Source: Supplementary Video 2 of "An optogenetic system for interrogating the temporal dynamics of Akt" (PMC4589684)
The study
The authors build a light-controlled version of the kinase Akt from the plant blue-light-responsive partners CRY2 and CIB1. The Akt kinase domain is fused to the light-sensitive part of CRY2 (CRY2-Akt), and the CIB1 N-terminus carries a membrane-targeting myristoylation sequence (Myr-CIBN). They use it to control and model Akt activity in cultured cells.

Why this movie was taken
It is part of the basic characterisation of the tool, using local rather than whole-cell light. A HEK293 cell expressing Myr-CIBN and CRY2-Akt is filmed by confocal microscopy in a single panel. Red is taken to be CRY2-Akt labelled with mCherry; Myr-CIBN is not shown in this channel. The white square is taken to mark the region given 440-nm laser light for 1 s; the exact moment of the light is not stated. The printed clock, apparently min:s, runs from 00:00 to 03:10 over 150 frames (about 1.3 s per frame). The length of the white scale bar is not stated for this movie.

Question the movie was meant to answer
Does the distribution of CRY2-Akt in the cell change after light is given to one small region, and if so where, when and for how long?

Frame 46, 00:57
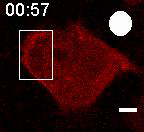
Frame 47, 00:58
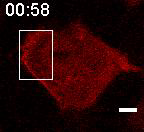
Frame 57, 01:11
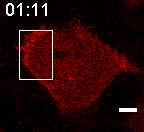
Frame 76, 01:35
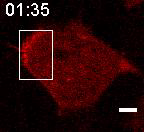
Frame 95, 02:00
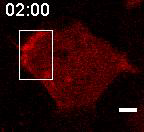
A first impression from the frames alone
One brief local pulse leaves a CRY2-Akt crescent that stays local for over two minutes. Seen: the rim appears at 00:57, is still confined to the lobe at 03:10, and the far flank never forms one. Known: CRY2-CIBN complexes last minutes in the dark, and a lipid-anchored protein normally diffuses laterally, so free bound complexes should spread noticeably in this time. Inference: something restrains them. Candidates are CRY2 clustering on the membrane, repeated release and local rebinding, crowded or folded membrane, or slow CIBN diffusion. If clustering is responsible, a nominally monomeric recruitment tool would be making a lasting, high-density Akt patch.

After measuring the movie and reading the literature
Local light leaves a lasting membrane kinase patch
In one cell, a single local blue flash left the kinase on the lit side for over two minutes, after a brief weaker spread to neighbouring unlit membrane; the paper already plots most of this, and the film cannot say whether anything special holds the patch in place.

In 1 of 1 cell and one local pulse, CRY2-Akt moves to the membrane of the lit lobe and stays there to the end of the film. The tests that would name a cause (anchor and kinase imaged together, FRAP, low-clustering CRY2) cannot be run on these files, so the cause is untested.

Seen: the lobe rim gains 39 grey levels in the first 20 s, 55 at 65-90 s and still 41 at about two minutes, with errors near 2; the lower-right flank forms no rim and the right tip shows only a small early rise. Frame differences and total signal show no splice, and no bleaching that could make a crescent.

The word confined needs correcting. Within two or three frames a thin rim also forms on the lower-left flank outside the box, +25 early and +7 late; against another reference it ends at zero. Membrane diffusion looks too slow for this; activated CRY2-Akt crossing the cytosol, or stray light, is likelier (inference). The edge profile shows no lasting broadening.

Does something restrain the patch? A ring model with diffusion alone on uniform membrane fails, since it predicts a persisting flank and a falling upper lobe. That speaks for the first reader, but the model omits supply, release and anchor pattern. Published CRY2-CIBN tails are about 5 um and dissociation takes about 5 min, so a crescent of 15-20 um need not visibly spread in two minutes. The same cell under global light (Video 1) recruits most strongly at this lobe, and Fig. 1b shows bright Myr-CIBN there. More anchor or more folded membrane is thus a plain reason for its strength.

Video 1 also speaks against part of that reading. The lobe is strongest but not longest-lived: it keeps 0.57 of its signal late, the right tip 0.95 and the lower-right flank about 0.83 with a wide range. And the lobe falls under global light while it rises after local light. Cytosolic supply, ruffling or clustering could cause that rise; nothing here separates them. I therefore give the ordinary explanation about 60% and clustering about 15%.

The source paper already plots the main effect for this cell to 120 s (Supplementary Fig. 1d). The nearest outside paper opened is PMC6240110. What is left is a brief out-of-box arm and a lobe that sharpens, in one cell and one plane. Interest is low.

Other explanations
1. CRY2 clustering holds the patch (about 15%). For: no broadening, patchy crescent, lobe rises after local but not global light; CRY2 wild type clusters on membranes (PMC5601944). Against: spots away from the rim resemble existing Myr-CIBN puncta (by eye); no obvious new cytosolic clusters. No low-clustering control.
2. Folded or ruffled lobe membrane alone (about 15%). For: edge moves out about 3 px, one row's rim widens 6 to 11 px then 8, filaments sprout. No membrane marker, so untested.
3. Free diffusion on a uniform membrane (about 5%). A 1-D ring with D = 0.1-1 um2/s predicts the flank stays near its start (0.19-0.21) at 85 s and the upper lobe falls; observed flank 0.02, upper lobe rises 0.34 to 0.47. The model leaves out supply, release and anchor pattern, so it rejects only diffusion acting alone.
4. Bleaching, drift, scaling (under 5%): the neighbouring regions change in opposite directions; shape change does add error.

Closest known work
PMC4589684 (source, opened): same cell; plots local gain and unchanged far membrane.
Nearest outside paper: PMC6240110 (opened): CRY2 recruited to CIBN-CAAX follows the light pattern plus a 5-um tail from dimer diffusion. Same principle; differs in anchor, HeLa cells, cargo, sustained light. Left as new: only the short-lived out-of-box arm and the lobe's rise, n = 1 cell.
PMC5309899 (opened): CRY2/CIBN recruitment under 10 s, dissociation about 5 min; other cargo.
PMC7735757 (opened): reports, citing Benedetti 2018 (not opened), that prolonged local light spreads Cry2/CIB1 dimers through the whole cell; here one 1-s pulse reached only nearby membrane.
PMC5601944 (opened): CRY2 oligomerization and low-clustering mutants; a needed control, not a local-crescent study.
PMC9308134 (abstract opening only): model of membrane recruitment with BcLOV4.

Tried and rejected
My earlier statement that this lobe lasts longest under global light: withdrawn, a check contradicts it (lobe 0.57, right tip 0.95, lower-right 0.83). Angular rim profile: noisy because the edge moves. A lobe/flank ratio: late denominator near zero, not used. Fitting a diffusion constant: not identifiable in one plane with uneven anchor. Title searches for two recalled papers did not return them. Myr-CIBN was judged by eye only.

